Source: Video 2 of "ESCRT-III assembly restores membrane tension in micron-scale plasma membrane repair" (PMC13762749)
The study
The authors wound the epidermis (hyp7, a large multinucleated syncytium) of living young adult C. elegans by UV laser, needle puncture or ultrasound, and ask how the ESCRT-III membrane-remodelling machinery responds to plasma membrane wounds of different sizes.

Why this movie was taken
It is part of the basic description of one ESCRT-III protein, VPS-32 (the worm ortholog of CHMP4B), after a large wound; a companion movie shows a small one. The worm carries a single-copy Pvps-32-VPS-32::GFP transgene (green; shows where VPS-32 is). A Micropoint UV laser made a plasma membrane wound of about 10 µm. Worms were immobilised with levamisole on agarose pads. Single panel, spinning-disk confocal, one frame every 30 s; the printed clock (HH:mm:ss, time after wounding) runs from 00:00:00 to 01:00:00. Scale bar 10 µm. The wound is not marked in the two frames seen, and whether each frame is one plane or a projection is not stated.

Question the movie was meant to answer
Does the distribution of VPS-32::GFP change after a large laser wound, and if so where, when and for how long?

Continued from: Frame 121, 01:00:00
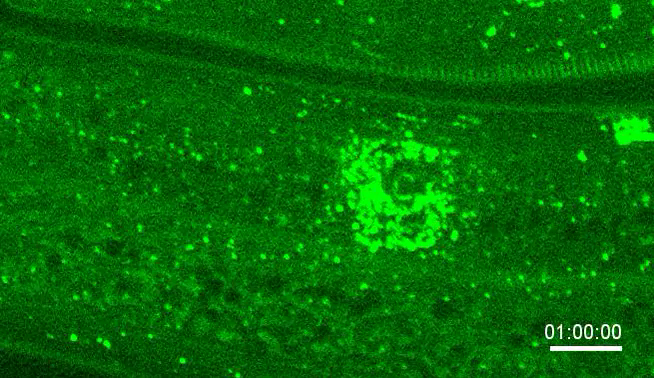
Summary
VPS-32 is an ESCRT-III subunit. In other systems it polymerises on membranes and helps bend and cut them. At time zero, hyp7 contains a diffuse VPS-32 pool and scattered puncta. Within 1 min, VPS-32 accumulates as a haze at the presumed wound, too quickly for new synthesis; calcium entry is a likely trigger, untested here. By 4 min, puncta form a seam-facing row, which merges by 8 min and partly thins by 11:30.

A slower phase begins near 15 min, making a broken ring by 19:00 and a broad, nearly continuous collar by 26:30. The collar keeps gaining, by about a quarter to 34:00, and looks still brighter later. A VPS-32 cluster near the body margin, present from the start, also doubles after about 36 min, so deeper focus could explain much of that late rise. In the companion large-wound movie, where that view is steady, VPS-32 keeps building until about 80 min. The VPS-32-poor centre narrows from roughly 8 to 5-6 µm, probably by infilling. The collar probably contains endosomes and damaged membrane undergoing repair or clearance, but resealing cannot be judged.

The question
Yes: VPS-32 redistributes strongly and locally. It is absent from the site at 00:00:00, detectable by 00:00:30-00:01:00, a discrete row by 00:04:00, a broken ring by 00:19:00 and a collar by 00:26:30, still present at 01:00:00. Early assembly lies mainly at the seam-facing edge; later assembly surrounds the site in zones several micrometres wide.

The movie answers "whether" and "when it starts" clearly, but "where" and "how long" only partly. The wound is unmarked, depth changes, bright areas are clipped and recording stops before VPS-32 leaves. The companion large wound supports the reading of "where": its VPS-32-poor centre coincides with a gap in the membrane marker, and both narrow over 2 h. The companion small wound differs, forming a compact patch that peaks within 10 min and then shrinks.

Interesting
1. VPS-32 arrives in two phases, before about 8 min and after 15 min. Early assembly could act on the plasma membrane and later assembly on endosomes; RAB-5 vesicles gather at hyp7 wounds within 10-15 min (PMC7043892). The timing is fairly secure here, its meaning is a guess. Companion bleaching shows about half the lost VPS-32 signal returning within 2 min at 1 h, so the collar is not inert. Test with membrane and endosomal markers, and calcium chelation.

2. VPS-32 outlines hollow bodies 2-3 µm wide beside or within the collar (45:30, 52:30, 57:30). The largest then breaks into puncta and loses over half its signal, although focus may contribute. These may be enlarged endosomes, macropinosomes, vesicle rosettes or Golgi-derived cysts like those seen at needle wounds in hyp7 (PMC10176212). Test with RAB-5, RAB-7, PI3P and Golgi markers, extracellular dye uptake and correlative electron microscopy.

3. Distant puncta nearly double in number by 8-12 min, even across the seam, then decline as the collar grows. On the wound side they are densest about 30-40 µm away and sparse nearer. The companion large wound shows a similar brightening and decline, and unwounded epidermis shows no such rise, so a syncytium-wide signal loading VPS-32 onto endosomes is plausible. Confidence is moderate, because focus drifts and the samples are single worms. Test with full z-stacks, simultaneous calcium imaging and sham-irradiated worms.

